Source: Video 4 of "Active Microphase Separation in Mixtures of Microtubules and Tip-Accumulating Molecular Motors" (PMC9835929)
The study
The authors mix purified, stabilized microtubules (bovine brain tubulin, GMPcPP) with human kinesin-4 (Kif4A), a motor that steps to microtubule plus ends and accumulates there. They film how the mixture organizes at different concentrations. There are no cells; ATP and a regeneration system supply energy.

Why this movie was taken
It follows a sample at 10 µM tubulin, which the text links to this video; the matching figures give 200 nM kinesin. Kinesin is GFP-labelled (blue) and microtubules carry Alexa 647 (black/grey), on a white background. Left: XY maximum projection (black frame), with YZ (orange frame) and XZ (green frame) views beside and below it. Right: a computed 3D surface of the network with orange and cyan cutting planes; it is absent in the first frame. Spinning-disk confocal imaging; chambers are typically about 0.1 mm high. The printed clock runs from 0 to 220 min. No scale bar is visible in the frames supplied.

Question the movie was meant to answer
How do the overall shape, the surface and the distribution of microtubules and kinesin change over time at this tubulin concentration?

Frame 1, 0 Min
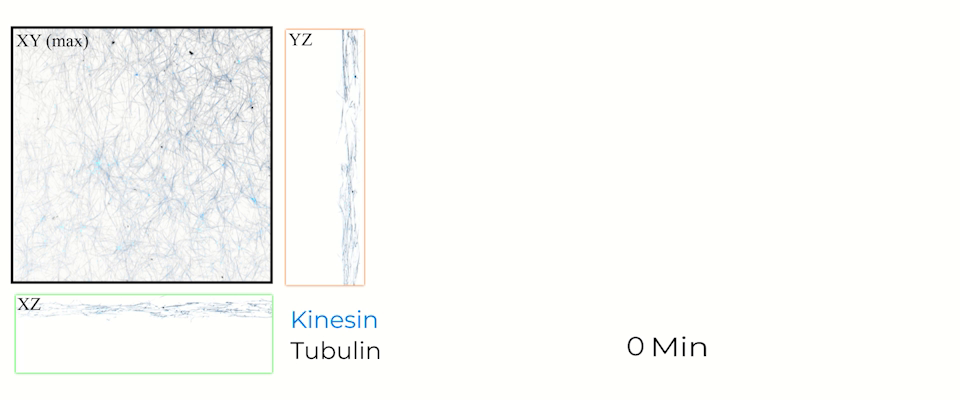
This is a minimal active material: stabilized microtubules, the motor Kif4A and ATP. GMPcPP strongly suppresses microtubule growth and shrinkage, so changes in architecture should come mainly from filaments being moved, bundled and sorted. Kif4A steps toward plus ends and accumulates there. In related work, motors clustered at these ends can grip neighbouring microtubules and pull plus ends together, building asters with kinesin-rich cores and minus ends pointing outward. The experiment asks what larger structure follows at 10 µM tubulin, and whether motor and filament become spatially separated as it forms.

At 0 min the microtubules form a loose network of curved, crossing threads, denser on one side of the field. It is mostly disordered, but the threads already lean weakly toward one in-plane direction, in every part of the field; flow during loading is a possible cause. Many threads are long enough that they are probably bundles rather than single microtubules. Kinesin is spread along much of the network but already concentrates in a few spots, the clearest with filaments radiating from it, so plus-end clustering has probably begun locally; polarity itself is not resolved. The side views show a thin layer, its filaments lying mostly in plane, confined to one side of the imaged depth. Settling, crowding or the chosen depth range could explain this, but one frame cannot decide. No 3D surface has been computed yet.

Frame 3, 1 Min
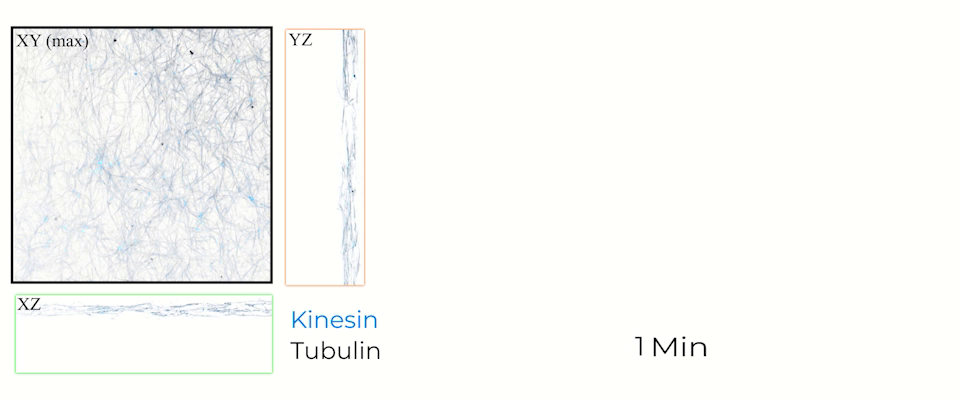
The network is already contracting as a connected material. In about one minute, landmarks across the whole field draw together by roughly 2% along one in-plane axis: the sparse side moves toward the dense side, the dense edge moves slightly the other way, and spacing along the perpendicular axis changes by only a few tenths of a percent. Drift would carry everything the same way, so this is internal shrinkage. The threads' weak initial lean runs perpendicular to the direction of shortening.

The shift is small enough to miss by eye: the same kinesin-rich spots persist, including the clearest one with filaments radiating from it, and the mesh looks otherwise unchanged. Many small plus-end clusters are probably pulling at once, with shared filaments adding their pulls over the field. In other assays Kif4A moves at up to hundreds of nanometres per second, so a motor could run along a microtubule of several micrometres in well under a minute. Moving long, entangled bundles through fluid probably sets the slower pace of the network. The spots do not yet visibly gather more filaments.

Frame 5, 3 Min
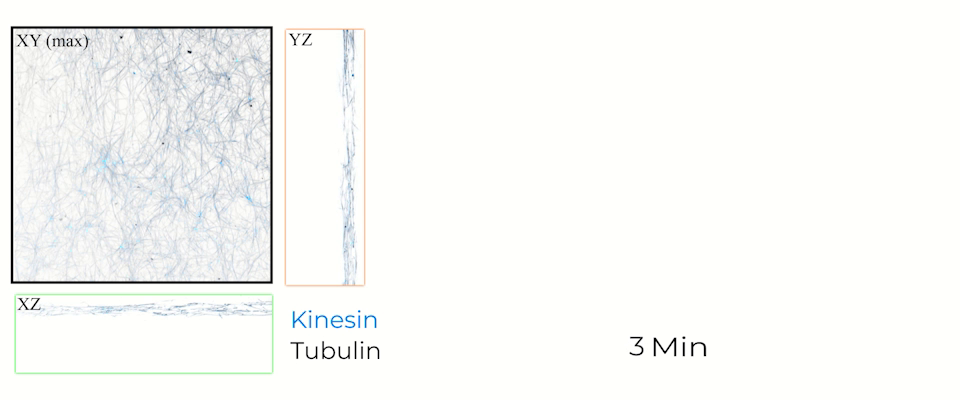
The network keeps contracting as a connected material, now visibly. Landmarks on the sparse side, including kinesin-rich spots and dark specks carried with the filaments, have moved toward the dense side, the clearest aster-like spot has followed by less, and spots at the far dense edge have moved slightly the opposite way. This convergence shortens the network by roughly 4% along the same in-plane axis, with little change along the other. Uniform drift would shift every landmark equally, so internal shrinkage fits better.

Clustered kinesin is probably pulling plus ends together at many sites, with shared filaments transmitting the force. The aster-like spot is itself carried along, so it is not the sole centre of contraction. The uneven direction might reflect the chamber's shape, the density gradient or the filaments' weak initial lean across the axis of shortening. Individual kinesin spots have not clearly merged or grown, and the layer's thickness shows no consistent change.

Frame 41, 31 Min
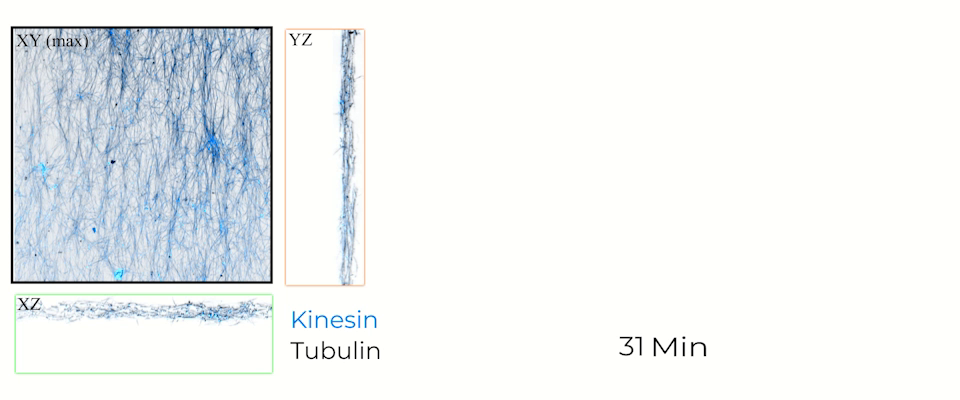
The network keeps contracting along the same in-plane axis, losing a little over 40% of its extent in 28 minutes while spacing along the other axis hardly changes, and its microtubules have aligned across that axis. The aster-like spot has travelled about 40% of the field width toward the dense side. Later, a dark clump entering behind the aster gains on it. These unequal speeds rule out simple drift. With the far side now moving outward too, the contraction centre probably lies beyond the field. The pace falls gradually, from about 2% per minute to about 1.4%, perhaps as the network loses slack or the motors meet more drag.

Compression along one axis would turn filaments perpendicular to it, amplifying their weak initial lean, while bundling by Kif4A could reinforce the order. The aster survives transport, its kinesin-rich core now stretched along the aligned bundles, so clustering and bulk contraction coexist. Kinesin and tubulin signals strengthen steadily, as densification would predict. Thickening is not shown: the layer broadens and brightens abruptly at about 6 min as the imaged depth is reset, so it was probably cut off before.

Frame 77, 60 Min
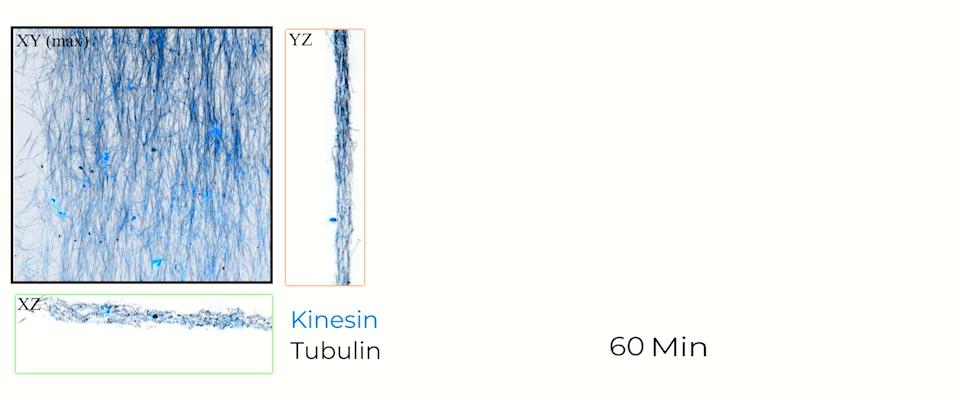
The network keeps contracting across its filaments and now exposes a free edge, left by microtubules withdrawing into the aligned body and leaving sparse, disordered filaments outside. The gap between the aster and the trailing kinesin-rich spot shrinks by about 35% in 29 minutes, fairly steadily, while landmarks separated along the filaments stay nearly the same distance apart. The field was apparently recentred after 51 min, so the aster's backward jump is not motion of the network.

The edge runs parallel to the filaments. This suggests that material can retract inward from an unattached side, whereas pulls along the filament direction are probably balanced by neighbouring material or the chamber ends. Steady motor pulling against viscous drag would fit this pace. Bundles look darker and more closely packed, and kinesin spots move closer without clearly merging; motor and filament remain intermixed. The layer now slopes through depth, indicating out-of-plane displacement, but thickening is not clear.

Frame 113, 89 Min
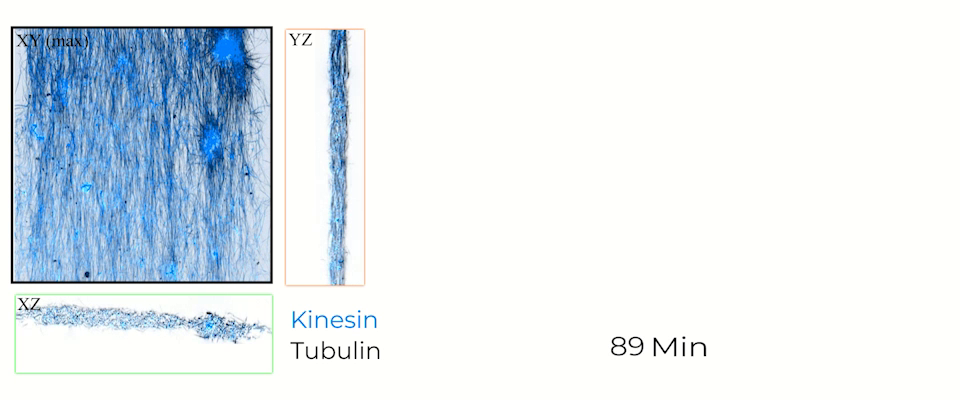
The network has contracted into a band with two free edges, its microtubules still aligned along its length. The second edge entered as the field was repositioned, supporting the earlier inference that the contraction centre lay beyond the field. Gaps between landmarks confirm real shrinkage: the aster and trailing kinesin-rich spot are about 47% closer across the band, while spacing along the filaments changes little. The gap closes at a nearly constant absolute rate, so fractional contraction has sped up, perhaps because denser bundles let clustered motors engage more neighbours.

Two large kinesin-rich aggregates near the newly exposed edge approach the aster from the other side. They were already assembled when they entered view, so their growth was not seen. Dense microtubules surround and radiate from their kinesin cores, probably with plus ends inward. Motor and filament are therefore partly separated here, though still intermixed in most of the band. The band bulges in depth at an aggregate but remains thin elsewhere.

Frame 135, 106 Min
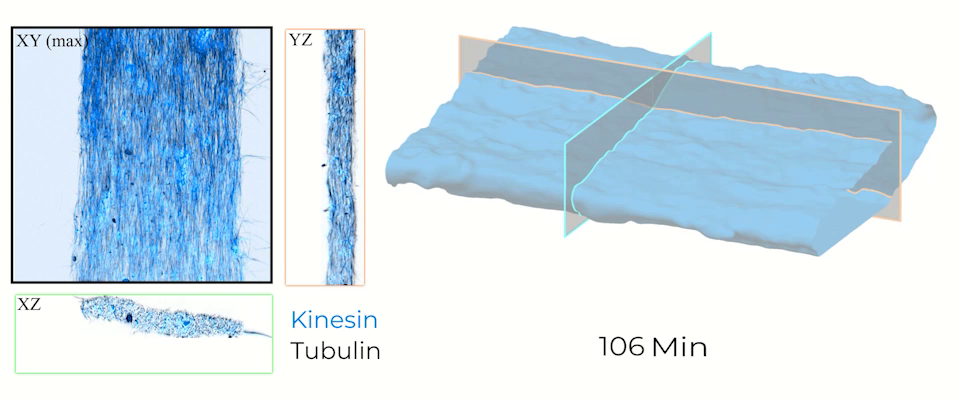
The network is pulling itself into a compact slab, still narrowing across its aligned microtubules and now also thickening. Before the field moved, the gap between the lower kinesin aggregate and small clusters across the band shrank about 25% in 11 minutes, while spacing along the filaments barely changed. The band kept narrowing afterwards, so both edges now lie well inside the field. Thickness began rising before the shift, so material squeezed sideways is probably stacking in depth as well as packing more tightly. The layer also tilts through depth.

The large aggregates did not dissolve: after 100 min the view moved along the band, carrying them to or past its end. Here kinesin forms small, elongated clusters throughout the cross-section, so motor and filament remain intermixed without a kinesin-rich shell. Sparse filaments fringe the edges, perhaps too weakly crosslinked to be drawn in. The newly displayed 3D surface shows a continuous, flat body with gentle undulations; its appearance is not itself an event.

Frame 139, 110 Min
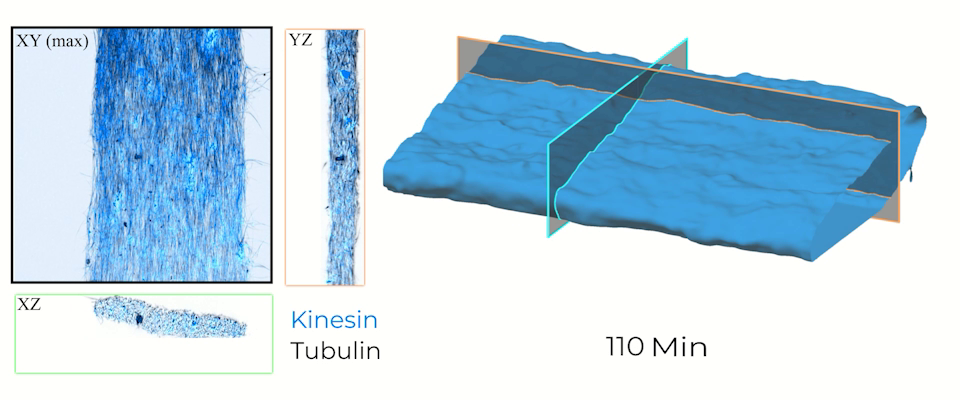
The slab keeps contracting across its aligned microtubules, losing roughly 5% of its width in four minutes. One edge moves inward, a dark clump embedded between the edges follows by less, and the opposite edge barely shifts. This graded displacement fits shrinkage spread through the body, superimposed on drift, rather than material being stripped from one side. Kinesin clusters distributed through the cross-section are probably still pulling locally on neighbouring bundles. Specks separated along the filaments shift together, so that direction again shows little shortening.

Per minute, the fractional narrowing is somewhat less than before the field moved, perhaps because crowded filaments resist further packing, but the interval is short. Thickness cannot be judged: the slab's lower side ends in a straight line at the limit of the imaged depth, so any material stacking there would be missed. The clump and a kinesin cluster newly visible in the lengthwise section were probably carried into its plane, not assembled there. Motor and filament remain intermixed, with sparse filaments outside one edge. The 3D body stays flat with gentle undulations; its stronger relief comes from the rendering becoming opaque, so it is not evidence of wrinkling.

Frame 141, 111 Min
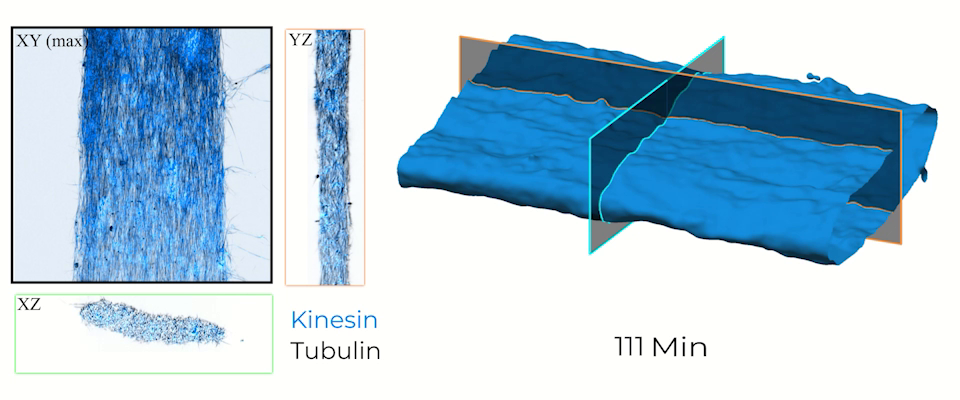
The same slab keeps contracting, seen after the view was moved sideways and in depth. The embedded dark clump, the kinesin-rich patches and the edge specks all reappear in the projection, shifted together, so this is the same stretch of material. The clump has left both sections only because their planes now cut elsewhere. Landmarks across the band are about 5% closer together, while spacing along the filaments is almost unchanged. The slab is about 3-5% narrower, so the narrowing is real contraction rather than variation along the band.

The new depth range reveals the lower side that was cut off straight at 110 min; it is irregular and fringed, so the extra thickness is not evidence of sudden stacking. Elongated kinesin clusters are scattered through the full cross-section, with no kinesin-rich surface. The tuft of long filaments at one edge was already there and is better framed after the sideways move; it probably consists of poorly crosslinked bundles left behind as the body retracted. Shallow relief runs mostly along the filaments, and no new wrinkling is evident.

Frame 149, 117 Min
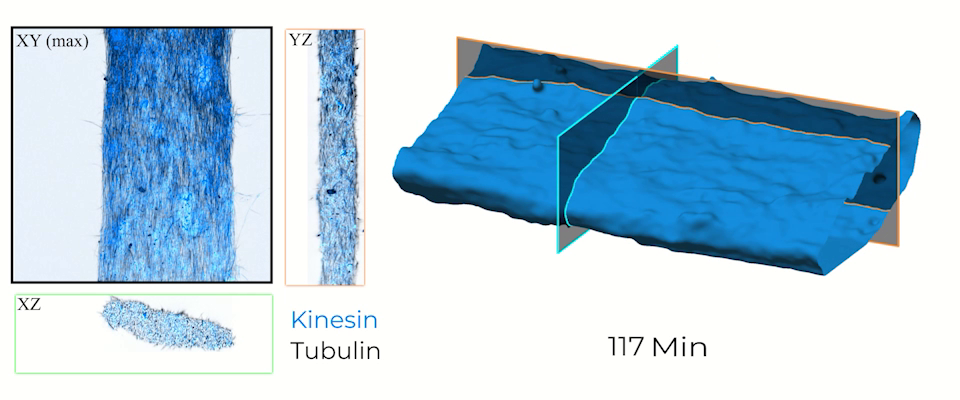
The slab keeps drawing together across its aligned microtubules, losing about 10% of its width in six minutes. The same two large kinesin-rich patches can be followed here. They shift together along the band but keep nearly the same spacing along the filaments and similar positions relative to the edges. That fits contraction distributed through the body, with kinesin clusters still pulling neighbouring bundles together. The cross-section thickens by about a fifth while its area hardly changes, so most of the squeezed material is probably stacking in depth rather than packing more tightly.

Motor and filament remain intermixed through the cross-section, without a kinesin-rich shell. The splayed tuft abruptly thins between 113 and 114 min although the slab does not jump; it may have been drawn in or have broken away, and the frames do not show which. An elongated bump, first seen at 114 min, flattens by 117 min, perhaps a loose bundle settling onto the slab. Shallow relief persists along the filaments, but no large-scale wrinkling has developed.

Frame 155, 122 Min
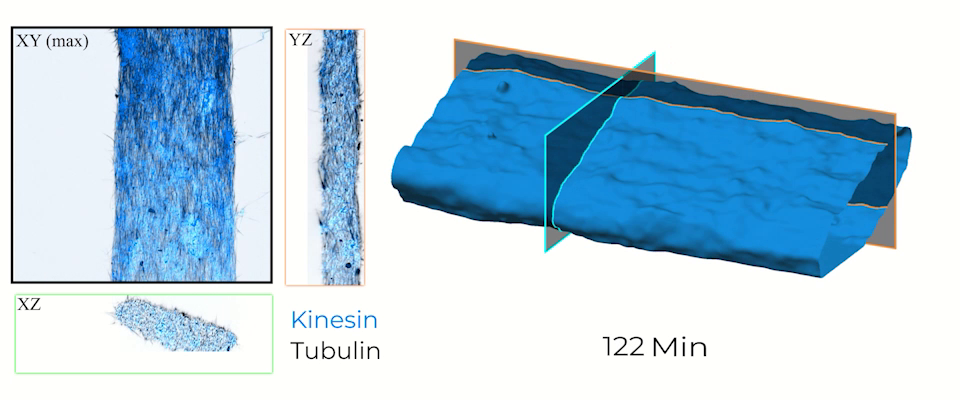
The slab keeps contracting across its aligned microtubules, losing roughly another 8% of its width in five minutes, so crowding has not yet stalled the motors. Displacement is graded: one edge moves inward most, an embedded dark clump by less, and a kinesin-rich patch and the opposite edge hardly at all. That supports shrinkage spread through the body, probably driven by many kinesin clusters pulling neighbouring bundles together, with drift added. The two large kinesin patches shift together along the band with almost unchanged spacing, so the filament direction still shows little shortening.

Short, dark, tubulin-rich tufts now dot one face of the cross-section, and fine filaments bristle from the edges. Loose bundle ends would look like this, but so would filaments beginning to turn outward. The section looks slightly thicker and more steeply tilted, consistent with some material stacking in depth. Its lower side ends flat, perhaps at the limit of the imaged depth, so thickness may be underestimated. Kinesin remains scattered among the filaments, without a shell. A small pointed bump appears by 119 min and persists, perhaps a protruding bundle or clump; large-scale wrinkling is absent.

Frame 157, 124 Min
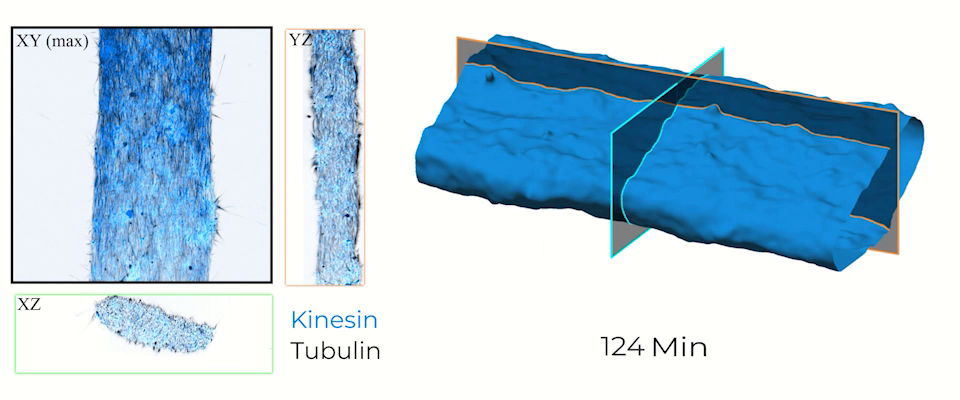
The slab remains an aligned, crosslinked body and keeps contracting, although the view has moved nearly half a field along it. The lower kinesin patch and the dark clump from 122 min reappear in the upper half of the field, so the two views share material. Within that shared stretch the body is about 5% narrower, in line with the recent pace; the newly exposed end is a little wider, which hides part of the change.

The depth range also seems to have been shifted. The cross-section's lower side, flat at 122 min, now shows a complete, irregular boundary, supporting the suspicion that the slab had been cut off. Its apparent extra thickness is therefore not evidence of fresh stacking. Dark, tubulin-rich tufts stud this newly visible face as well as the other one, so they are not confined to one side; they may be bundle ends not drawn into the body or filaments turning outward. Kinesin stays scattered throughout the interior without a shell.

Surface relief along the filaments and undulation of the edge look somewhat stronger. That could be early buckling or simply a rougher stretch, and this pair of frames cannot separate them.

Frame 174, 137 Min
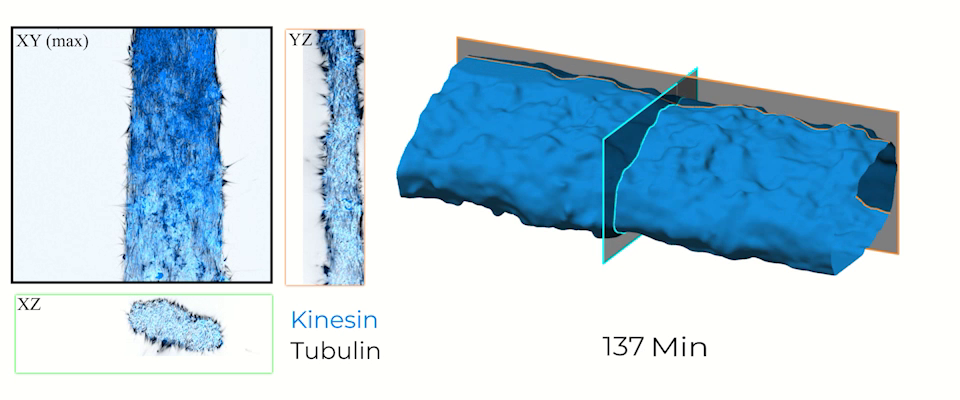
The slab keeps contracting across its microtubules and is now reorganizing internally, with filaments and motors beginning to separate. The same material narrows by about 15-17% in 13 minutes, only a little more slowly than before, so crowding has still not stalled the motors. The cross-section becomes rounder, gaining roughly 15% in thickness by about 130 min, so much of the squeezed material is probably moved into depth; the tufts at its surface exaggerate this somewhat.

Tubulin-rich tufts now fringe both edges and much of the cross-section's perimeter, while kinesin in the body gathers into coarser, brighter patches. Clustered motors are probably gathering plus ends inside, leaving minus ends splayed outward; polarity is not resolved. The lengthwise section now cuts nearer the edge, which exaggerates its tufts, but the fringe also appears in the other two views. Its spread around the surface favours outward turning over stray bundle ends.

The surface changes from shallow, lengthwise relief to irregular bumps and pits, most noticeably after 132 min. This fits uneven local rearrangement better than regular buckling, though part of the jump may be a shifted view.

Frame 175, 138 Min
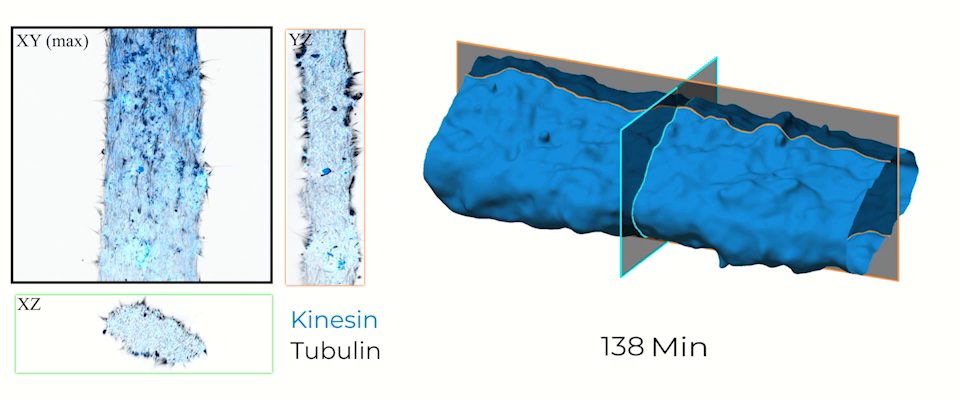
The slab did not widen or reorganize much in this minute; the view has moved nearly half a field along it. Part of the old stretch is still in frame, with the same edge shape and the same kinesin-bright clump, and there the body is slightly narrower, by about 2%. The greater average width comes from the newly exposed end, so contraction continues. The depth range also seems recentred, and extra thickness is not evidence of fresh stacking.

The new stretch supports outward filament splaying. Tubulin-rich tufts ring nearly the whole oval cross-section, including the face near the depth limit before, as expected if clustered motors hold plus ends inside and minus ends point outward. Dense clumps, some kinesin-rich, dot the body and perimeter. The interior kinesin looks paler and more finely grained, but the shared material pales by the same abrupt step, so this is mainly display scaling and does not show that kinesin dispersed. There is still no continuous kinesin shell. Irregular bumps and pits occur along the new stretch too, so roughness is not confined to one place, but their growth cannot be judged.

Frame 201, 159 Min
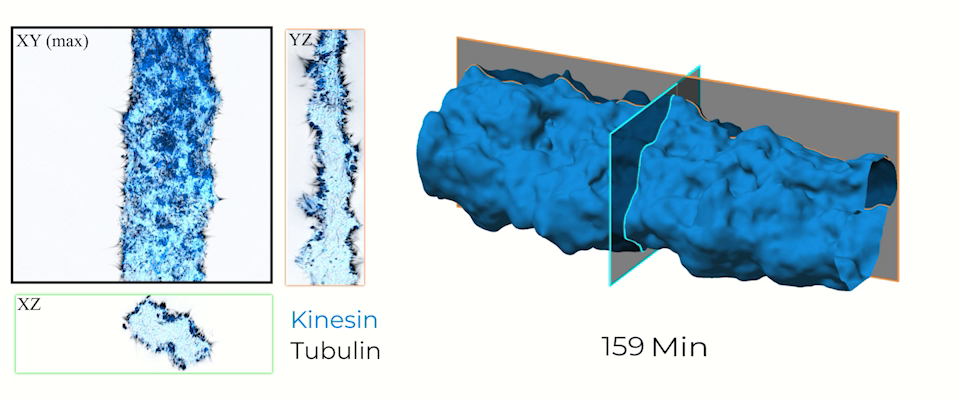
The slab has shifted from mainly contracting to sorting its components and roughening its surface. It narrows by about 10%, at a rate that roughly halves after 145 min. Meanwhile, tubulin-rich tufts thicken into dark patches that nearly enclose the cross-section, leaving kinesin bright throughout a comparatively tubulin-poor interior. The fine lengthwise texture gives way to mottling in the projection. Microtubules near the surface are probably turning outward as clustered Kif4A holds their plus ends inside, although polarity remains unresolved. Spacing along the band also shrinks by a few percent, as expected if filaments no longer brace it lengthwise.

The separation is therefore a tubulin-rich rim around kinesin, the reverse of the kinesin shell I had been checking for.

The same stretch can be followed, so the roughening now counts as real growth: a small surface feature persists while bumps and pits multiply from about 145 min, and a notch deepens in the cross-section. Local motor pulling, or a surface layer outgrowing the shrinking interior, might fold the rim inward. Irregular spacing argues against simple, regular buckling. The lengthwise section becomes scalloped too, though its narrow end may partly reflect an off-centre cut.

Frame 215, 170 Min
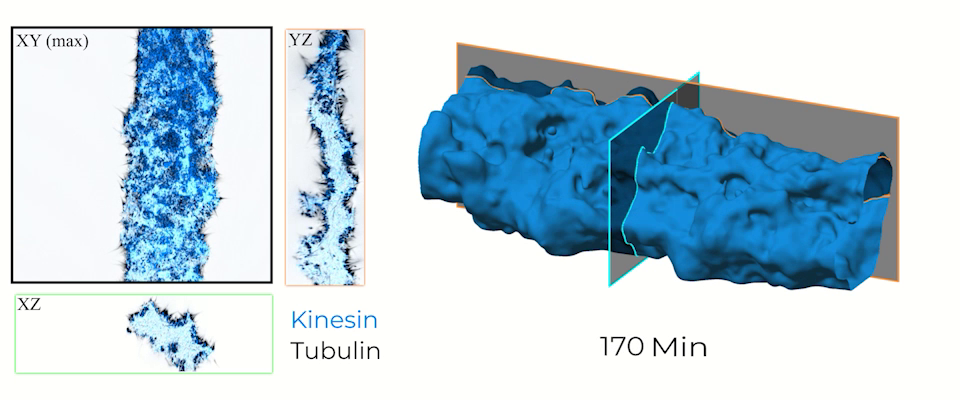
The composite has almost stopped narrowing, losing only about 2% of its width in 11 minutes, and now mainly roughens by deepening surface features that already exist. The same pit, beside two small knobs, grows deeper and broader, while a shoulder in the cross-section sharpens from about 162 min into an undercut notch by 170 min. This persistence supports continuing local deformation rather than flicker in the surface reconstruction.

Tubulin-rich tufts line these indentations, and the kinesin-bright interior between them becomes a narrower, more winding strip in the lengthwise section. Dark pockets within the cross-section are probably rim folds crossing its plane, though internal tubulin clumps are possible. If clustered Kif4A holds plus ends inside, microtubules can point outward only near a surface, so continued sorting would favour thin kinesin layers lined by filaments on both sides. Infolding would create that extra surface without much further contraction. Polarity remains unresolved, and off-centre cutting may exaggerate the mottling at the strip's narrow end.

